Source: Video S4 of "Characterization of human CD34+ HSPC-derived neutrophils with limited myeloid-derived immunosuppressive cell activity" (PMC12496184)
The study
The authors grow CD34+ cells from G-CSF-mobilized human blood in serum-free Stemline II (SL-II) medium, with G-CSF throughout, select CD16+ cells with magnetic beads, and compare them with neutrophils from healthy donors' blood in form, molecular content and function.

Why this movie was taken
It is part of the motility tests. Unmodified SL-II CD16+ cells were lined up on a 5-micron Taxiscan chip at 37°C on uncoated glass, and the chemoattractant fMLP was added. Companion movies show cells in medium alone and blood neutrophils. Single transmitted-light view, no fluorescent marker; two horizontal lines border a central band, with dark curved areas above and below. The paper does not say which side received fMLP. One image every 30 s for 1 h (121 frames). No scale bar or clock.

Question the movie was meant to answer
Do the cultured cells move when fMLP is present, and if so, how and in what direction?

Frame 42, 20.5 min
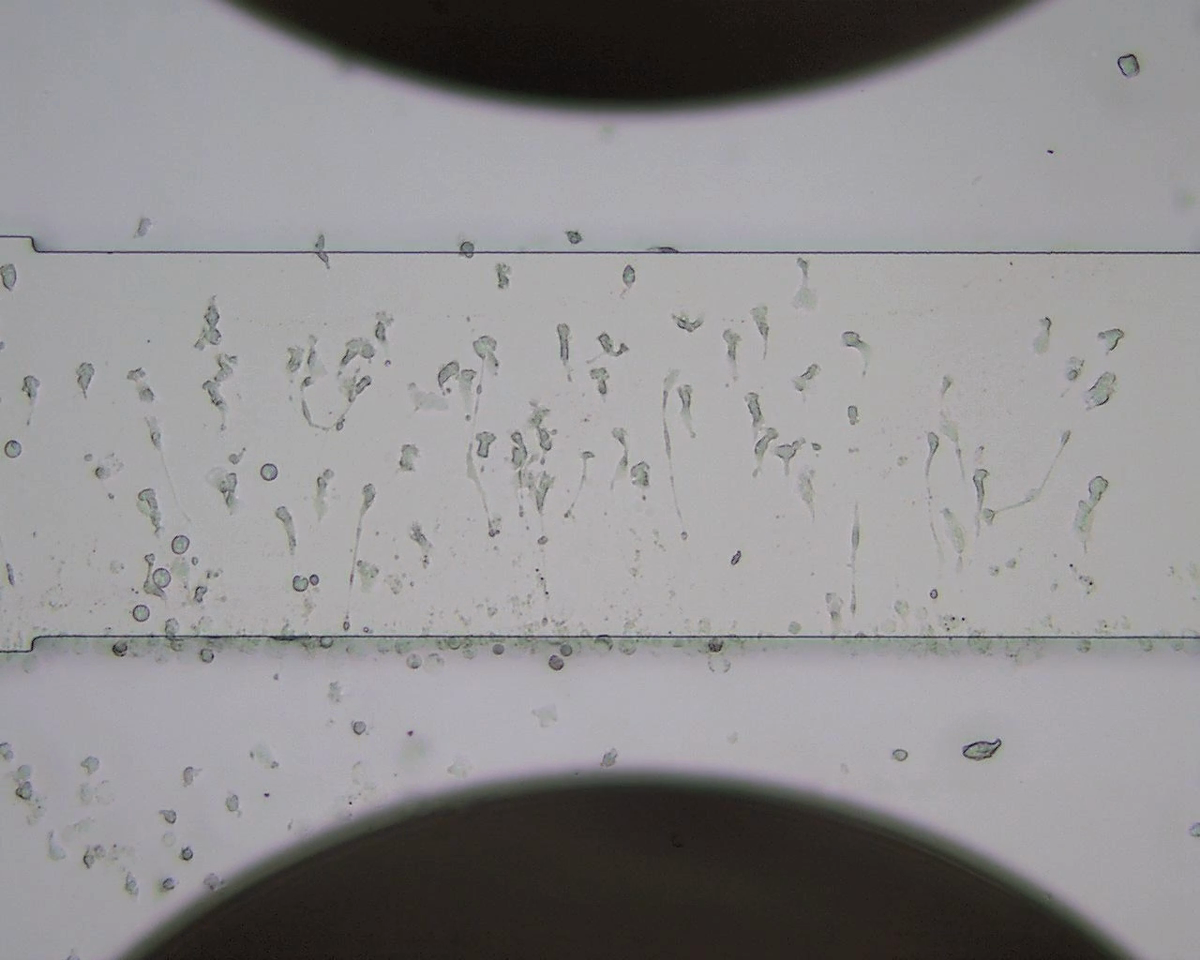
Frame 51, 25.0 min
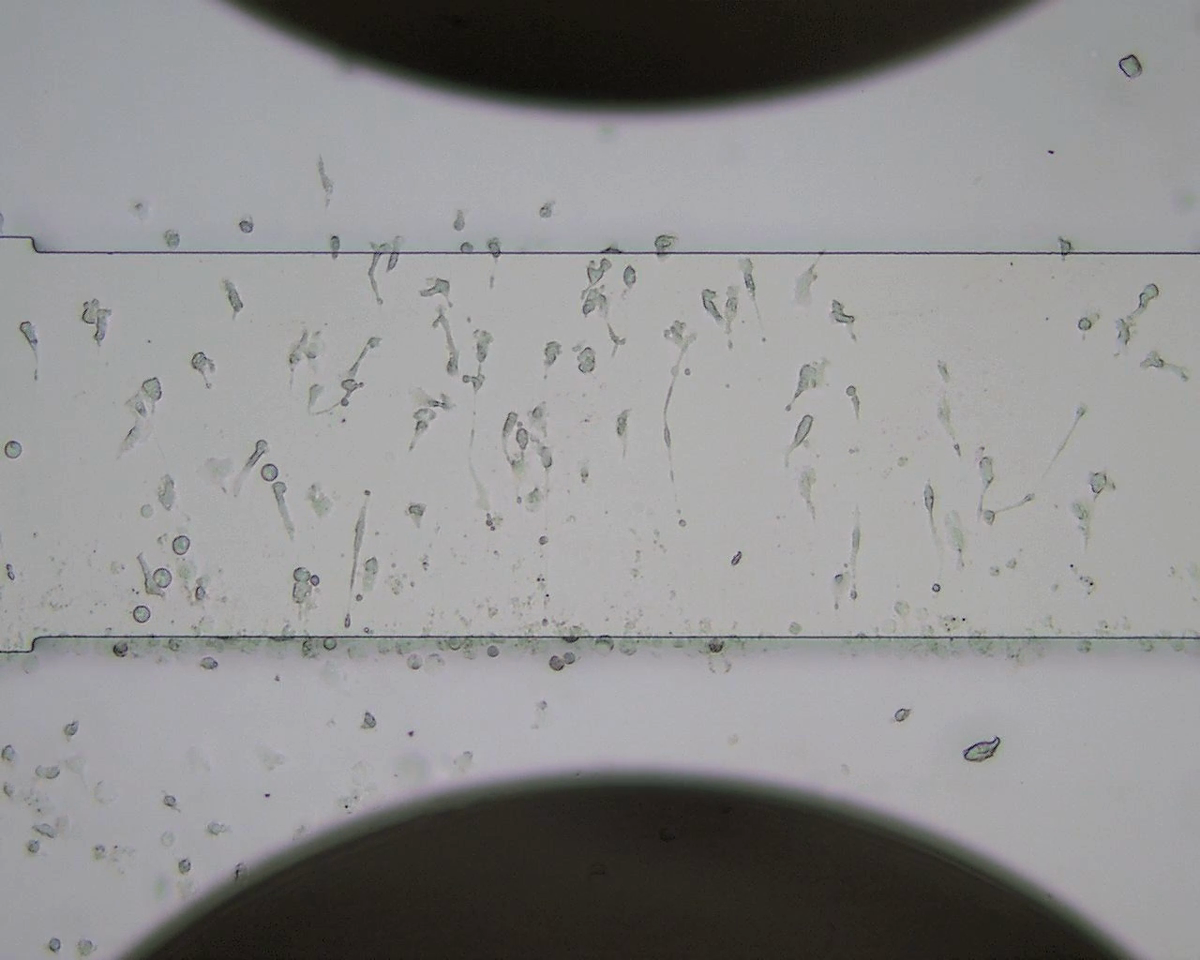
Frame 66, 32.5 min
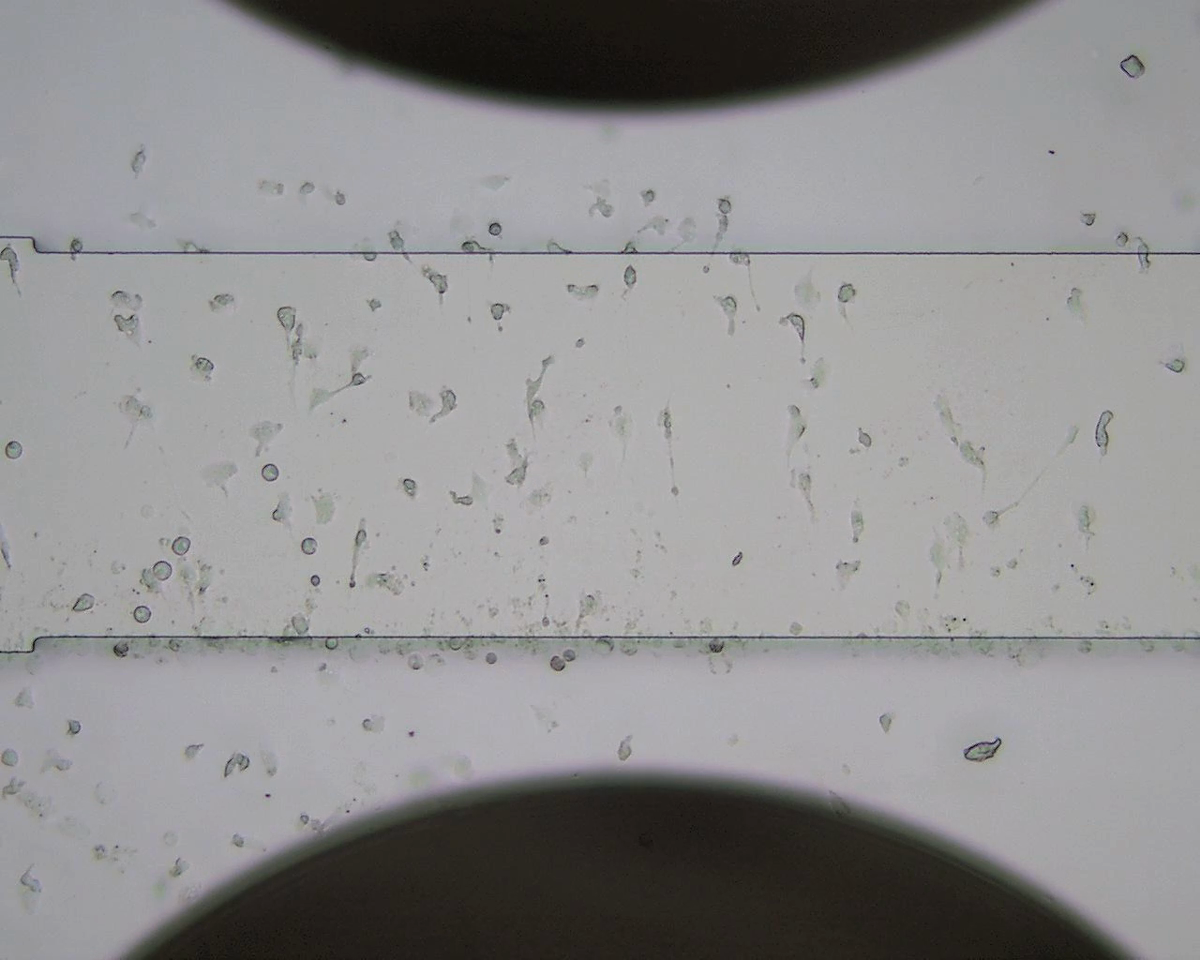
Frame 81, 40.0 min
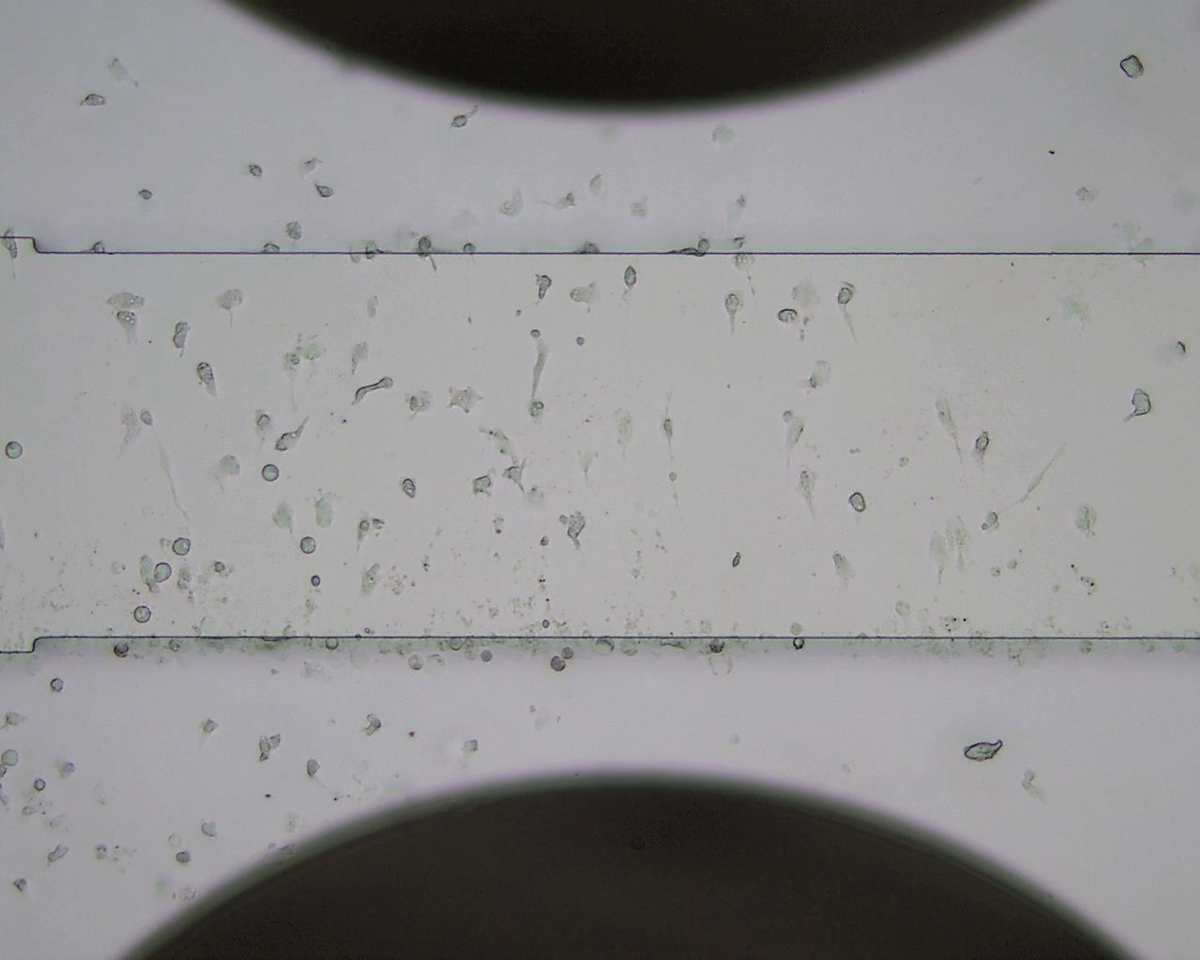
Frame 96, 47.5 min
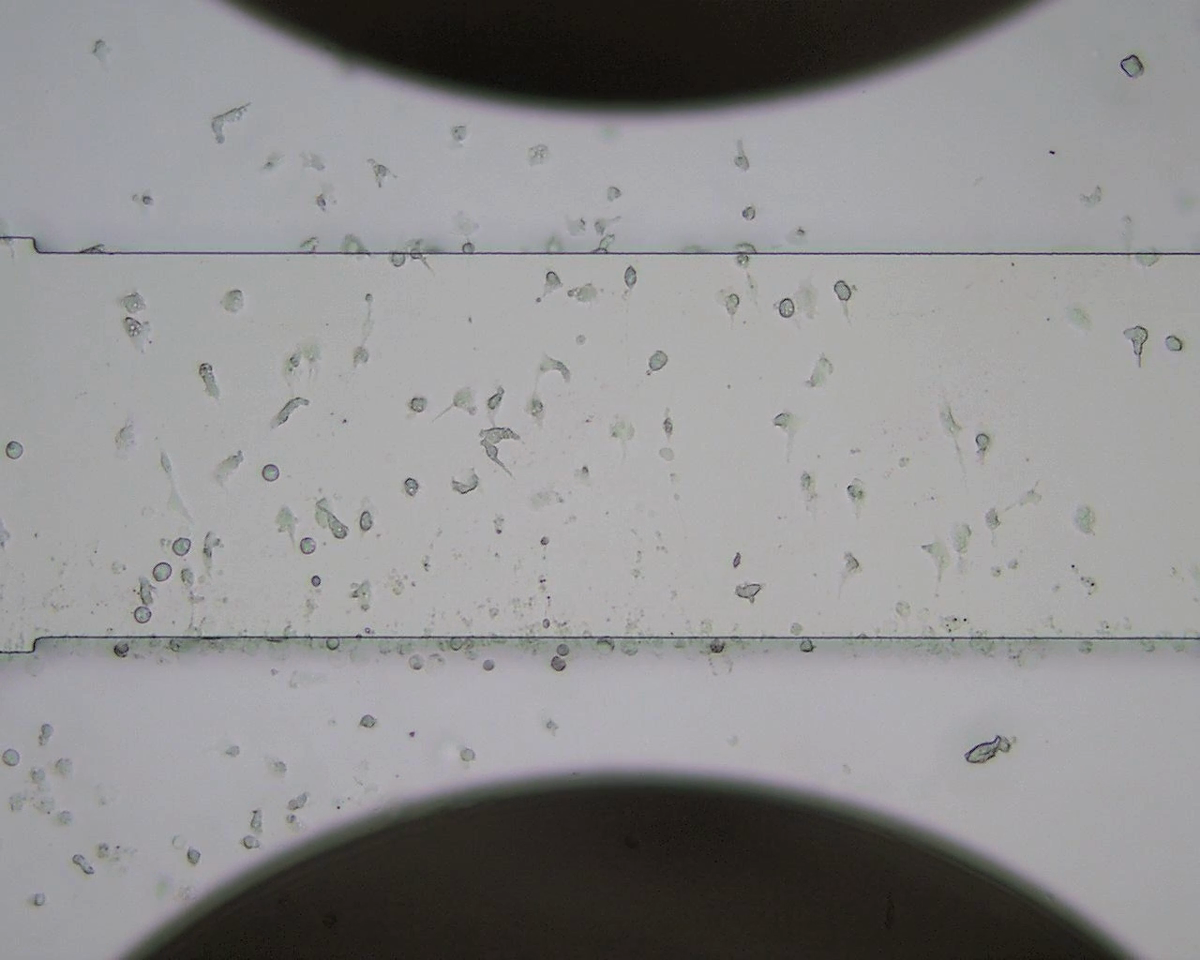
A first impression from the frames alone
Shared inward heading fails at about 24 min while the crawling speed of the remaining movers does not. Earlier tracking gave about 90% inward moves to 18 min, about 80% from 18 to 24 min and mixed headings afterwards. Yet late runs, inward or sideways, are as fast as the early leaders or faster. Directional sensing and the crawling machinery therefore come apart in time. Gradient decay, receptor desensitization, cell-made attractants that compete with fMLP, or departure of the best responders could each cause this.

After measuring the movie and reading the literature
Cultured neutrophils stop or leave; few lose direction
In one movie, lab-grown neutrophils crawled together to one side for about 24 minutes, after which far fewer were moving because cells stopped or left, and the few still crawling had a weaker shared direction although the quickest of them were as fast as before.

What cannot be tested comes first: no gradient tracer, fresh fMLP or adhesion block exists in these files, and cultured cells with fMLP appear in one movie only. The cause is therefore open. The movie's look fits its assigned identity, since its tailed, flattened cells resemble the unstimulated cultured cells and not the blood cells.

The first reader proposed that the cells' shared heading fails at about 24 min while crawling speed survives. The heading part is real but gradual. Moving steps are 96-99% inward to 24 min, 80% of 54 at 24-30 min and 48% of 21 at 30-36 min, and a second method agrees. Yet 20 of 23 long runs were still inward at 24-30 min, cells near the far edge kept their heading longer than mid-band cells, and inward bias partly returned by the end.

The speed part holds only for the quickest cells. Top speeds are kept, and fast late runs are visible. The median mover step falls by about a quarter, and the median net speed of long runs falls from 12-14 to 7-10 px/min.

The largest change is in how many cells move: 54% early, about 10% late. Lost inward drift splits into movers x0.18, heading x0.37, speed x0.81. Cells both stop and leave. Of 65 cultured climbers at 18-24 min, 16 stopped, 10 exited, 4 turned, 4 kept climbing and 31 were lost; at 24-30 min exits exceeded stops, 9 to 5. Blood cells with fMLP gave 96 exits and 1 stop among 134 counts. Rising non-moving steps, 125 to 196, show that departure alone is not enough.

Stickiness is a plausible reason. The paper plots higher adhesion of cultured cells to plastic, and stalled cells have long tails. This remains inference. A fading gradient is the main rival: blood cells lose heading after 42 min, but still moved inward in 24 of 24 moving steps at 24-42 min. Desensitization is untested. Late cells are not simply back to the unstimulated state, as fewer move than in that control.

The paper reports directionality and slightly slower movement, with no tracking of these movies. The nearest opened work is on infected neutrophils with failed tail retraction. New here is only the one-hour time course in culture-grown cells. Separation of sensing from crawling is partly supported.

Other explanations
(1) Gradient decay or flattening, about 20%. For: blood cells lose heading after about 42 min; far-edge cells keep heading longer than mid-band cells; in the lower chamber of S4 cosine goes 0.31 (12-24 min) to 0.16 to -0.25 to -0.22, few tracks. Against: in the blood chip the cue still worked at 24-42 min (24 of 24 moving steps inward, 9 tracks), although chips, dose and cell consumption may differ.
(2) Departure of the best responders, about 15%. For: 10 exits at 18-24 and 9 at 24-30 min. Against: non-moving steps rose by 71, so leaving alone is not enough; heading fell in the mid-band too.
(3) Adaptation or receptor desensitization of cultured cells, about 10%. For: earlier loss than in blood cells. Against: turning was seen in 4 of 34 resolved fates, but 31 more were lost. Untested.
(4) Competing attractant from cells, about 4%: some late runs pass among stuck cells; convergence was not tested.
(5) Tracking error or drift as cause of the whole fall, about 1%: block matching agrees. Some late downward tracks may follow residue or tethers.

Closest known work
Nearest, PMC9630475 (opened in passages): H. pylori-infected human neutrophils in EZ-TAXIScan orient to fMLF but lose speed and directionality through failed uropod retraction with elongation. Same: assay, attractant, long tails. Differs: infection; change over hours between assays. Left as new: the time course within one hour in culture-grown cells, with the split into fewer movers, weaker heading and kept top speed.
PMC3808352 (opened in passages): filamin-A-null mouse neutrophils are more adhesive and fail to retract tails; a knockout, no such time course in passages read.
PMC9630474 (opened in passages): review; CAPRI-deficient neutrophils show non-adaptive Ras, excess adhesion, impaired chemotaxis.
PMC4917115 (opened in passages): speed and accuracy scored as separate traits between cells, not over time.
PMC12629209 (abstract only): Kir channels and direction sensing. PMC2752192 (abstract only): chemoattractant guidance can desensitize at constant concentration.

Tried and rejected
Stage drift as cause: too small. Abrupt failure at 24 min: 20 of 23 long runs inward at 24-30 min. Permanent loss of sensing: inward heading partly returns. Return to the plain unstimulated state: mover fraction and block-matched heading fall below mmc8; in the lower chamber movers fall 0.20 to 0.05 in S4 but stay 0.17-0.23 in mmc8. Upper chamber as a gradient probe: no clear heading in S4 at any time (inward 40-62%). Position alone: heading fell in the mid-band as well, 0.87 to 0.26 to 0.18. One script returned nothing and was rerun.

